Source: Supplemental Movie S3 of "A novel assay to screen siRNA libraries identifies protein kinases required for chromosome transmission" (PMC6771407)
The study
The authors build an imaging assay in human HT1080 fibrosarcoma cells carrying a non-essential human artificial chromosome that expresses a short-lived GFP, so that cells losing the chromosome lose green signal. They use it to screen siRNAs, including a protein kinase library, and examine selected genes further in HT1080 and in non-transformed retinal pigmented epithelial (RPE) cells.

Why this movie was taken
It belongs to a set of live-imaging movies (S3–S9) made to evaluate, in living cells, what had been scored in fixed cells after siRNA knockdown of individual kinases. From the file name, these cells were treated with siRNA against PINK1, a kinase known for its role in mitochondrial quality control. Single greyscale panel, 265 frames; the signal appears to be a DNA or chromatin label, but the text available does not name it. The cell line (RPE or HT1080), frame interval, time after transfection and scale are not given. No clock or scale bar is visible in the frames seen.

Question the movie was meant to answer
How do cells treated with PINK1 siRNA go through mitosis, and what do their chromosomes and nuclei look like before, during and after division?

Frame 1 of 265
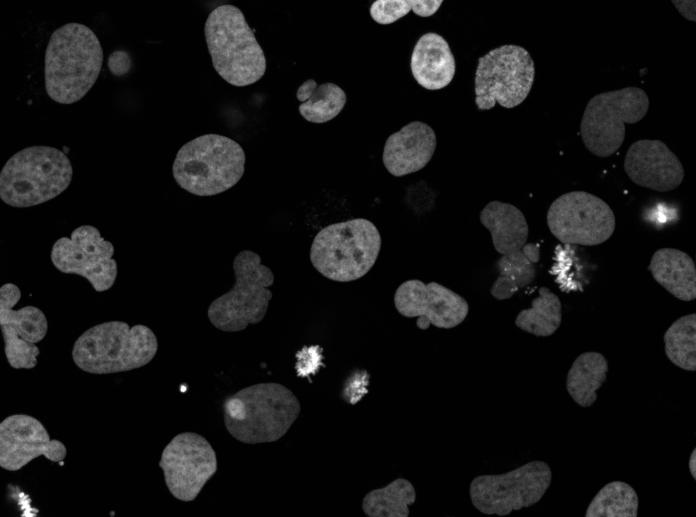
These are cultured human cells seen through their chromatin, probably by a DNA or histone label, so we can follow nuclei and chromosomes but not spindles, membranes or mitochondria. Normally a cell replicates its DNA, condenses it, attaches each sister chromatid pair to opposite spindle poles, separates them, and rebuilds one smooth nucleus per daughter. Chromosomes that lag or miss the main mass often end up in micronuclei or lobed nuclei. The experiment asks whether depleting PINK1, known best for marking damaged mitochondria for removal, disturbs this sequence.

The population already looks abnormal. Some interphase nuclei are smooth ovals with nucleoli showing as chromatin-poor holes, but many are deeply lobed or budded, and a few have small separate chromatin bodies beside them, probably micronuclei. In the study's movie labelled NC, probably the negative control, nearly all nuclei are smooth ovals. Such lobes suggest earlier faulty divisions, though nuclear envelope or lamina defects could also produce them.

Five compact chromatin masses mark about four cells in mitosis. Two small neighbouring masses, each well short of a full plate, could be the sister sets of one late anaphase; the others look like prometaphase or metaphase. A single frame cannot tell whether any cell is delayed; following them will.

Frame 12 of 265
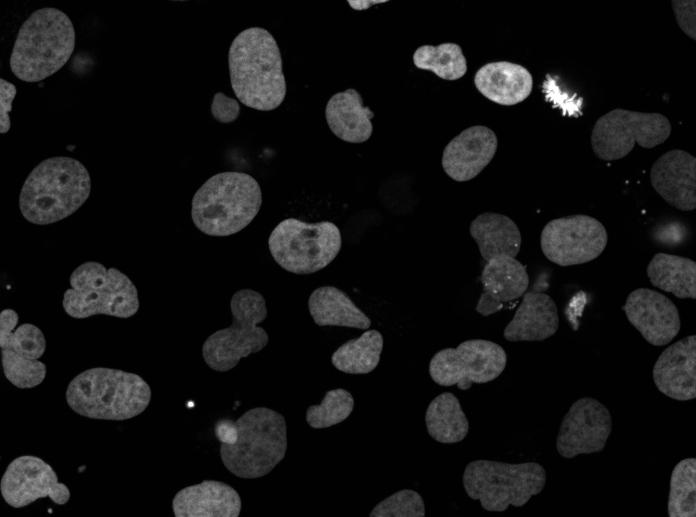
These cells can still complete mitosis. The notched, granular nucleus upper right was in prophase: its chromatin condenses into threads by frame 3, and by frame 5 it is a loose cluster of separate chromosomes, so the nuclear envelope has probably broken down. Kinetochore-microtubule attachments then presumably gather the chromosomes into a plate by about frame 7, which holds through frame 12 without anaphase.

The cell beside the oval nucleus keeps its plate until frame 7, splits into two sets at frame 8, and has them well apart by frame 9. That speed fits abrupt loss of sister cohesion. No clear lagging chromosome remains between them in this focal plane.

The two small central masses are probably the sister sets of one division already in late anaphase at frame 1: they swell and decondense together, becoming two similar nuclei by frame 8. Two other nuclei appear beside them from frame 2, but they come into focus already decondensed, so they are neighbours settling into the plane rather than products of this division. One of these is lobed from the start. At the far right, one compact chromatin mass stays condensed above the focal plane throughout, so that cell is either held in mitosis or dying. Most lobed interphase nuclei keep their lobes.

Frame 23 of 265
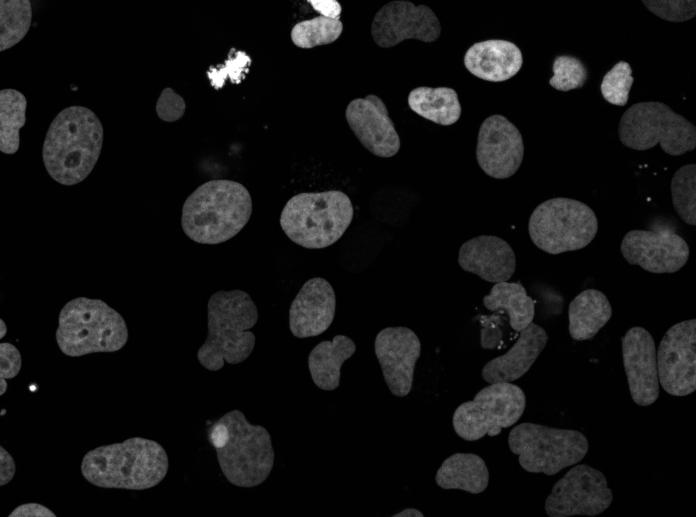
A second cell finishes division while another enters it. The upper-right plate holds through frame 12, turns face-on at frame 13, then divides. By frame 14 a second chromatin set lies beside the main mass, partly out of focus, and by frame 16 there are two. These probably reflect spindle checkpoint release and cohesin cleavage, about 9 frames after the envelope probably broke down. The sets decondense into two small, slightly notched nuclei by frame 23, with no obvious bridge or micronucleus in this plane.

The large nucleus at upper left turns granular by frame 16, then threadlike by frame 19. By frame 20 it is an irregular cluster, so its envelope has probably broken down, and a few chromosomes lie stranded beyond one end until about frame 22. At frame 23 they have joined a ragged, two-lobed mass, consistent with congression in prometaphase. The small body beside it stays smooth, so it is either another cell's nucleus or a micronucleus that failed to condense in step.

Some lobing is reversible: the four-lobed nucleus at left and the notched central one have rounded out, so changeable nuclear shape, probably from envelope and cytoskeletal forces, can mimic lasting segregation damage. The hazy condensed mass at far right is still undivided at frame 23.

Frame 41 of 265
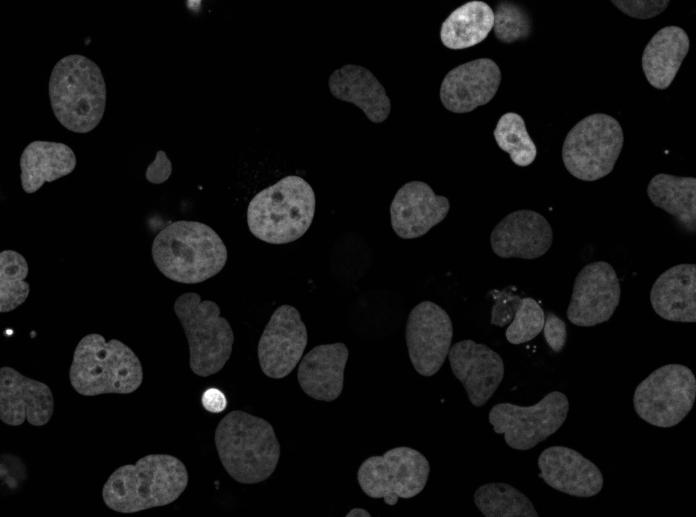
The one dividing cell in focus gathers its chromosomes but has not separated them when it is lost. Its two-lobed cluster tightens into an oblique, ragged plate by frame 24, probably as spindle microtubules align the chromosomes, then looks like a broad rosette at frame 32. That could be a plate turned face-on, which can immediately precede separation, or loosened alignment. About 12 frames after its envelope probably broke down it is still undivided, slightly longer than the earlier cell took, but one cell cannot establish a delay. It blurs out at the upper edge at frames 33–34, so its outcome is unseen. The small smooth body stays behind as this cell moves away, so it probably belongs to another cell.

At far right, the hazy chromatin mass remains compact and undivided until about frame 37, when it leaves with its neighbour. That persistence from frame 1 means either a long mitotic arrest or a dead cell's condensed nucleus.

The daughters of the last division keep rebuilding: one expands into a smooth oval, so its early notch was not lasting. Interphase nuclei still change shape both ways, and a small bud on the lower lobed nucleus persists, making trapped or herniated chromatin more plausible there. The compact chromatin ball beside the lower nucleus separates from it by frame 32 and stays dense, probably a dead cell's remnant rather than a micronucleus.

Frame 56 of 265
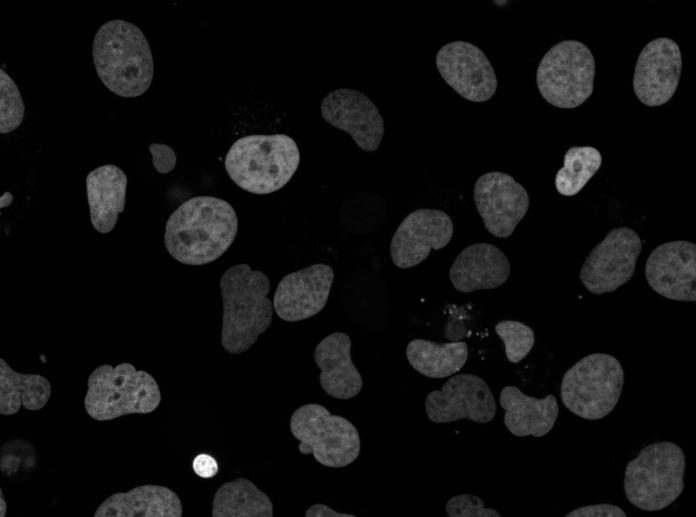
The in-focus cells all stay in interphase: every intact nucleus keeps its dispersed chromatin, and none condenses a set of chromosomes. Earlier cells spent several frames condensed, so a whole division in this plane is unlikely to have been missed. A strong mitotic arrest would make condensed cells accumulate, which this field does not show, though it is too small to estimate a division rate. One possible exception is a faint, round cell entering at lower left, which lies out of focus and holds a denser chromatin patch; it may be mitotic or dying.

The nuclei keep remodelling as the cells migrate. One lower-central nucleus narrows gradually into an hourglass by frame 56, and the oval above the debris becomes notched while moving. Both remain decondensed, so this is deformation, probably by cytoskeletal forces or a compliant lamina, rather than division. Other lobes are more lasting: the scalloped lower-left nucleus stays multilobed, and the lower nucleus's small bud persists even as its cell moves and turns.

Beside the granular debris, two nuclei move apart and the smaller broadens, perhaps by spreading or tilting. The debris follows neither, so it is probably extracellular or dead-cell material.

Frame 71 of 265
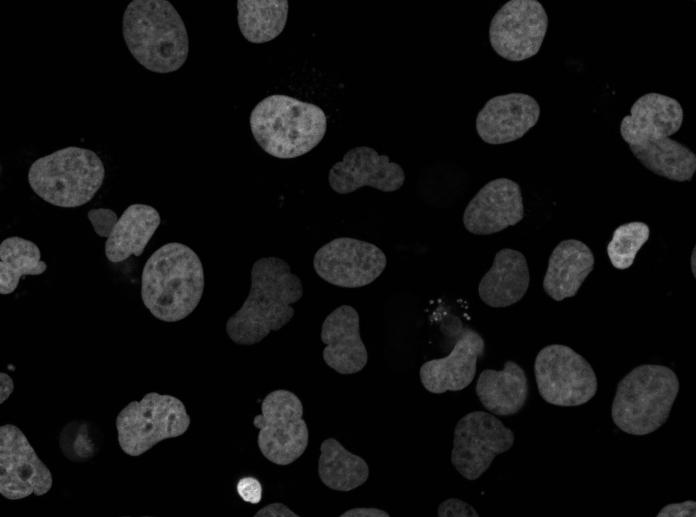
The cells remain in a long interphase, and most of the change is nuclear deformation during migration. No in-focus nucleus condenses into chromosomes. The upper-central kidney-shaped nucleus becomes scalloped by frame 63 and clearly multilobed by frame 71, so lobes can form without a division. Uneven cytoskeletal load on a compliant lamina is a likely cause. Such lobing is rare in the study's NC movie, so a PINK1 effect is possible, but this movie alone cannot show it. The notched nucleus near it smooths into an oval.

Crowding adds to this. At right, a migrating nucleus rounds up, then elongates as it reaches its neighbour, which is notched at the contact by frame 71. Beside the debris, the small nucleus moves back toward the curved one and overlaps its blurred tip; this is probably overlap in depth rather than fusion.

The faint, round lower-left cell keeps its compact chromatin patch through frame 71 without aligning or separating it, so it may be a mitotically delayed or dying cell lying out of focus.

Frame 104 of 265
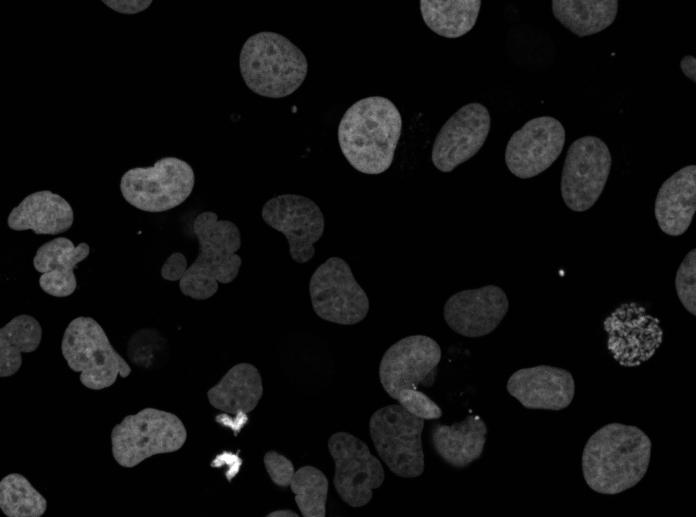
Mitosis resumes, so the quiet interval was no lasting block to entry. The smooth nucleus at left turns granular by frame 77 and is a cluster of condensed chromosomes by frame 80, before leaving the field. At frame 104 a large right-hand nucleus has resolved into threads, consistent with late prophase.

Most informative is the bilobed lower nucleus with the persistent bud. It turns granular at frame 91, with its bud condensing in step, and its chromosomes come loose by frame 93. They form a plate by frame 95 and two sets by frame 101, about 8 frames after the envelope probably broke down. A thin chromatin thread still joins the sets at frame 102; it is parted by frame 104, leaving a tail on each. That is a brief anaphase bridge, probably from a stretched chromosome arm or unresolved sister DNA. Nuclear lobing therefore does not prevent alignment, but this separation is not fully clean.

A second condensed daughter set enters from below the field by frame 95 and decondenses into a small oval by about frame 100, so another cell was dividing just out of view.

Meanwhile another interphase nucleus at left grows a narrow bud by frame 104, probably by local envelope herniation or squeezing. In the faint round cell the chromatin patch fades without dividing, making death or focus drift likelier than mitotic delay.

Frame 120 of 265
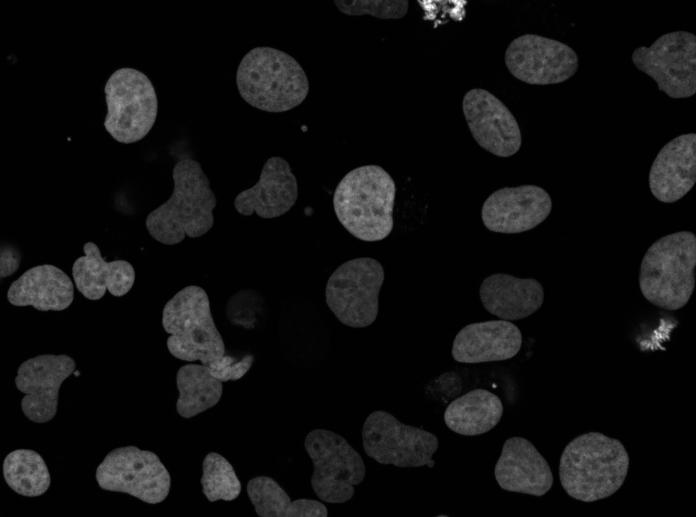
The lobed cell completes chromatin segregation and its daughters rebuild nuclei. The lower set is compact at frame 107 and becomes a small, slightly angular nucleus by frame 120. The other set slips out of focus beside its neighbour; the folded, streaky body wedged there at frame 120 is probably that daughter, so crowding may be shaping its nucleus.

The right-hand prophase cell has broken down its envelope by frame 105 and holds a tight plate at frame 112, then tilts partly out of focus from frame 117. A hazy patch beside it at frame 120 could be tilt or a second set. With no clear separation about 15 frames after breakdown, it is slower than the bilobed cell, which needed about 8, probably because attachments have not satisfied the checkpoint. Another cell at the upper edge, granular at frame 117, has condensed chromosomes by frame 119.

In interphase, one left-hand nucleus reabsorbs its narrow bud by about frame 112, while another keeps its bud and pinches into three lobes. Some buds are therefore reversible deformations of the envelope.

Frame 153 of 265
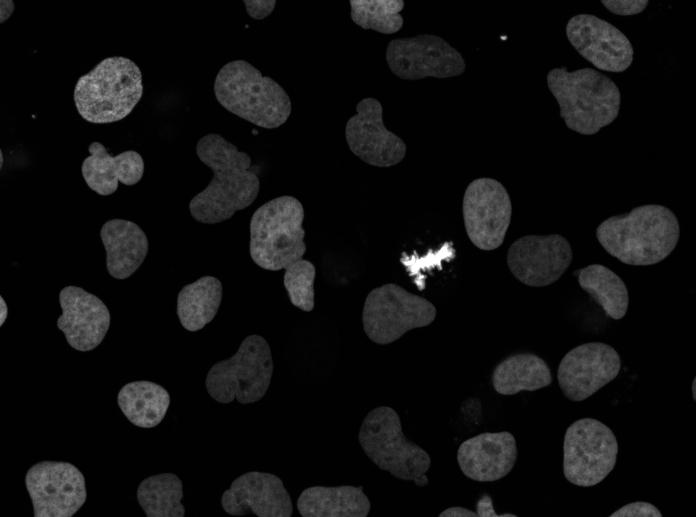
Several cells pass through mitosis in this interval. The slow right-hand cell probably enters anaphase at frames 121–122: its chromatin becomes streaky, then a set smaller than the plate remains with a hazy second patch to one side. That is about 17 frames after envelope breakdown, so its delay was temporary. A dense crescent there at frame 137 decondenses into a curved nucleus, probably a daughter. The round lower-right nucleus has loose chromosomes by about frame 125, holds a plate at frames 129–133, and shows two hazy sets apart at frame 134, about 10 frames after breakdown. One set returns to focus and decondenses. The upper-edge cell exits too: a small compact set is in view by about frame 130, and this daughter rebuilds a lobed nucleus.

The large central nucleus has condensed by frame 142 and forms a plate by frame 146. A clump projects from one side and is still there at frame 153, so some chromosomes stay off the main axis, perhaps drawn toward a third spindle pole.

The wedged body beside the lobed nucleus swells and smooths, supporting its identity as a daughter, while its probable sister becomes a smooth oval. The upper-left nucleus has turned granular, possibly early prophase.

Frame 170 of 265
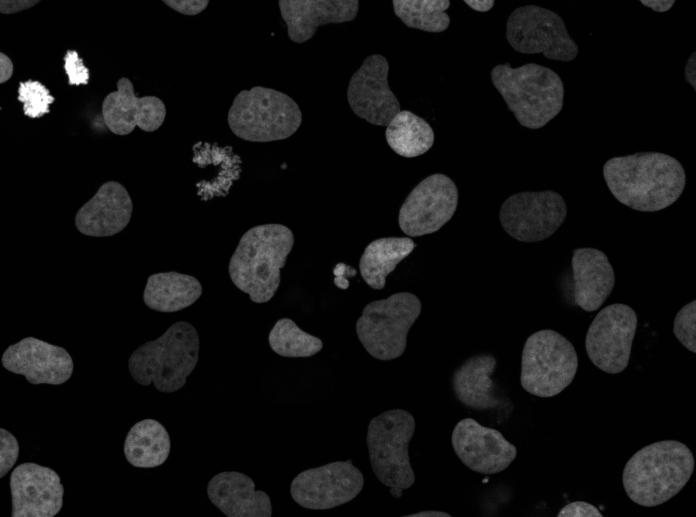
One cell visibly missegregates its chromosomes here, the clearest case so far. The central cell enters anaphase without resolving its projecting clump. At frame 154 its plate opens while the clump splays out separately, and at frames 155–156 two large sets are apart with loose chromosomes scattered off to one side. At frame 157 both sets are drawn to points toward that cluster, as if attached chromatin were being pulled between them. By frame 159 the cluster stands alone, and by frame 170 it remains as a few small rounded bodies beside one daughter, probably micronuclei with their own envelopes. Separation came about 11 frames after envelope breakdown, an ordinary time for these cells, so the checkpoint was not obviously holding the cell back. That fits a weak third spindle pole or kinetochores attached to two poles, which the checkpoint does not detect [PMC2719800], but a weakened checkpoint would look similar. The main daughters still decondense, but one or both probably lack chromosomes.

The upper-left cell does better. It condenses by frame 156, and an outlying chromosome at frame 159 appears to join the plate by frame 161. The plate turns face-on at frame 167, and two compact sets are apart at frame 168.

Nearby, the large curved nucleus turns granular by frame 167 and resolves into chromosomes at frame 170, still arranged in its former arc.

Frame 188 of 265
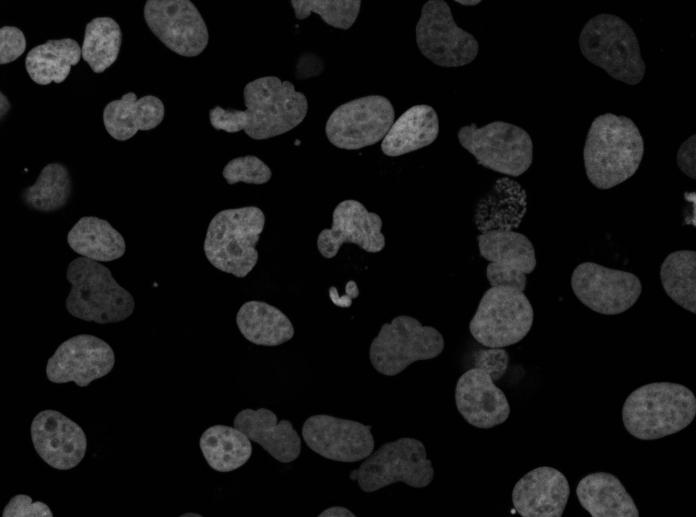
Three divisions now show different outcomes. The curved nucleus gives an apparently clean one: its arc of chromosomes closes into a ring at frame 172, forms a plate by frame 176 and holds it through frame 180. At frame 181 the plate has split with arms trailing, and by frame 182 two compact sets are well apart, with no bridge or laggard in this plane; they are decondensing into small nuclei by frame 188. An abnormal starting shape therefore did not prevent spindle capture and alignment. The upper-left daughters also rebuild nuclei, one lightly scalloped.

The missegregating cell's stray chromatin stays outside both daughters and remains compact, consistent with micronuclei, which in other cells often import proteins poorly and expand little. The adjacent daughter changes from a crescent to a multilobed nucleus with a bud, while its sister smooths to an oval. That difference could reflect uneven envelope assembly, but ordinary deformation is also plausible.

Mitotic entry continues in two cells: the dim right-hand nucleus is granular at frame 185 and breaks into condensed threads and spots by frame 188, probably late prophase, and a small nucleus partly hidden among its neighbours below it turns granular at the same time.

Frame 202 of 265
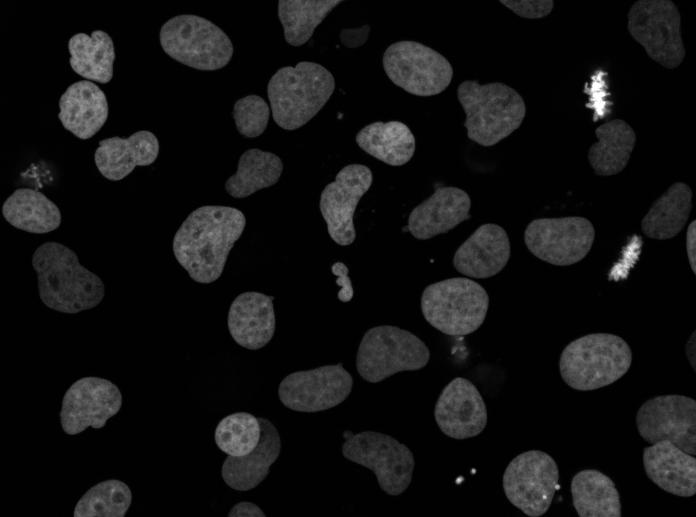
Mitotic entry comes in a burst: five cells condense their chromatin, and one goes right through. The dim prophase cell has lost its nuclear architecture by frame 189, probably through envelope breakdown, holds an edge-on plate at frames 193–195 and shows two sets apart at frame 197, before its chromatin drops out of focus. About eight frames from breakdown to separation argues against a general spindle checkpoint delay, though its final segregation cannot be judged.

The small, partly hidden nucleus started at nearly the same time. Its outline is lost by frame 191 and it is a knot of condensed chromosomes at frames 192–193, yet it is still an unsplit, narrow band at frame 202, so it already lags its neighbour.

Two large right-hand nuclei enter almost together. Both are granular at frame 193 and open rings or clusters of chromosomes at frame 195, and they tighten into plates by frame 200, probably as microtubules bring chromosomes to the equator. Neither has divided. A left-hand nucleus breaks into chromosome clumps at frame 202.

Condensed chromatin at the right edge relaxes into a notched nucleus, suggesting mitotic exit. The probable micronuclei stay compact, while the adjacent multilobed daughter smooths into a curved nucleus, so its lobing was partly reversible.

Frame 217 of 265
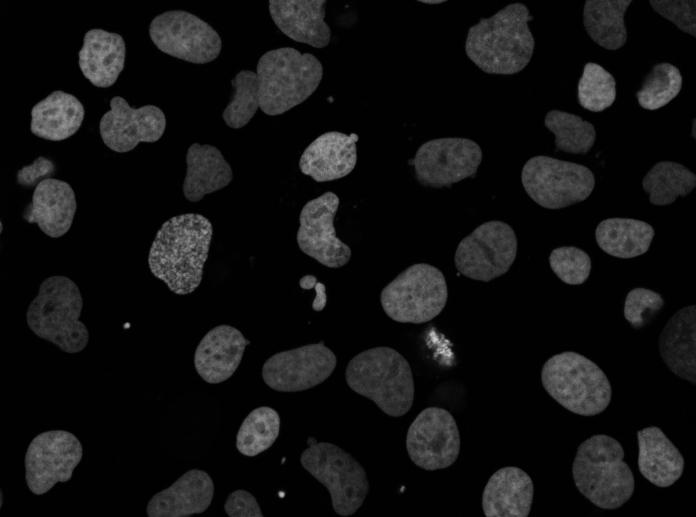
The two right-hand cells satisfy their spindle checkpoint almost together and leave mitosis. The upper plate has split by frame 205, its chromosome arms trailing as the sets move poleward. The lower one tilts into a rosette at frame 205, and its two sets are apart at frame 206. Both divide roughly 10–12 frames after their chromosomes first resolved, with no laggard or bridge in this plane. Their chromatin relaxes from frame 209, leaving small nuclei by frame 217; hollow or notched outlines in some daughters probably reflect focus or unfinished rebuilding.

The partly hidden cell is much slower: condensed since about frame 191, it drifts in and out of focus, shows an oblique plate at frames 213–215 and remains undivided at frame 217, some 26 frames later. Its checkpoint is probably still active, perhaps over incomplete attachments. The left-hand cell drops out of focus, then a small decondensing body appears there, probably a daughter.

A large left-central nucleus becomes coarsely granular by frame 217, consistent with prophase. The central interphase nucleus has grown a bud since frame 212, again without dividing. The probable micronuclei persist, still outside any main nucleus.

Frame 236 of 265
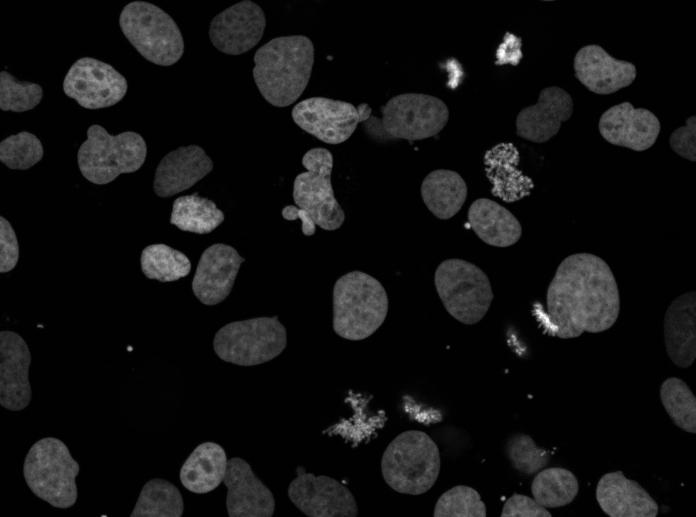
Another burst of divisions separates one truly delayed cell from its neighbours. The left-central prophase cell has condensed chromosomes by frame 220, holds a plate at frames 223–227, and has two sets apart at frame 229. A small chromatin piece lies between them in that frame and is gone at frame 230, so a lagging chromosome or arm was probably collected late by one set. Its two nuclei are rebuilding by frame 233. The large upper nucleus separates its chromosomes at frame 234 and the bilobed lower-right one at frame 236, so lobing again did not block alignment and separation. The partly hidden cell, condensed since about frame 191, still has an unsplit plate 45 frames later. Its spindle checkpoint is probably still active, although cohesion failing to release would look similar; the arrest is its own, not the population's.

The lower-central nucleus has broken into a three-armed chromosome cluster at frame 236, which may be early prometaphase or a multipolar arrangement. A right-hand nucleus is in late prophase.

The probable micronuclei now touch or overlap the curved daughter, which is becoming lobed again. Their outlines remain distinct, so this is contact without evident fusion.

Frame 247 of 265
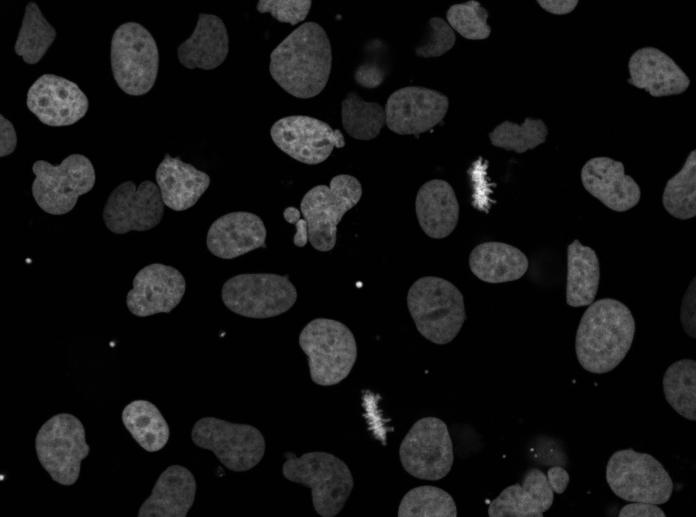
The three-armed chromosome cluster resolves into one plate, so it was probably ordinary prometaphase rather than a multipolar spindle. Its arms draw together by frame 238, presumably as kinetochores gain bipolar attachments, and an edge-on plate persists at frame 247. The right-hand prophase cell also aligns by frame 240. Neither has divided, which is compatible with normal checkpoint waiting at this age, given the 10–12 frames earlier cells needed.

The upper anaphase cell exits: its compact sets decondense from frame 238, leaving one scalloped nucleus and probably one blurred sister. The long-delayed plate fades out of focus after frame 238, so its outcome is unknown.

The left-central daughters expand and move apart. One presses against a dim interphase nucleus whose notch has already formed and now deepens into a cleft, so contact may add to the deformation. Near the lower edge, an oval nucleus seems to become lobed with a small bud by frame 243 without condensing, though overlap could contribute. The probable micronuclei remain distinct.

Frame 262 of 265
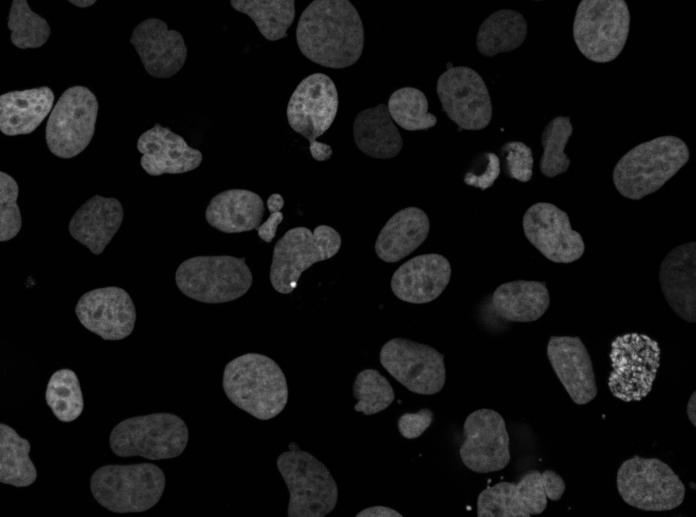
Both aligned cells pass the spindle checkpoint and divide, the lower one first. Its plate holds through frame 253 and is two sets at frame 254, which become small nuclei by frame 262. The upper cell keeps its plate until frame 255 and splits at frame 256, when a few long chromosome arms still stretch between the sets; they are drawn in by frames 257–258. It is decondensing by frame 262, one daughter a hollow crescent that may still be rebuilding. Neither leaves a lasting laggard or bridge in this plane. Both took roughly 18–20 frames from envelope breakdown, against 8–12 in most earlier cells, although each held an edge-on plate for most of that time. Alignment was therefore not the visible slow step; a few unsatisfied attachments could hold the checkpoint.

A large right-hand nucleus condenses into threads by frame 262, consistent with prophase. The upper-central interphase nucleus draws its bud out onto a narrow neck, probably by herniation or traction, showing how a bud might detach without mitosis. The cleft left-hand nucleus smooths after its neighbour moves away, supporting contact deformation. The probable micronuclei separate from the curved daughter and approach another nucleus, arguing against fusion.

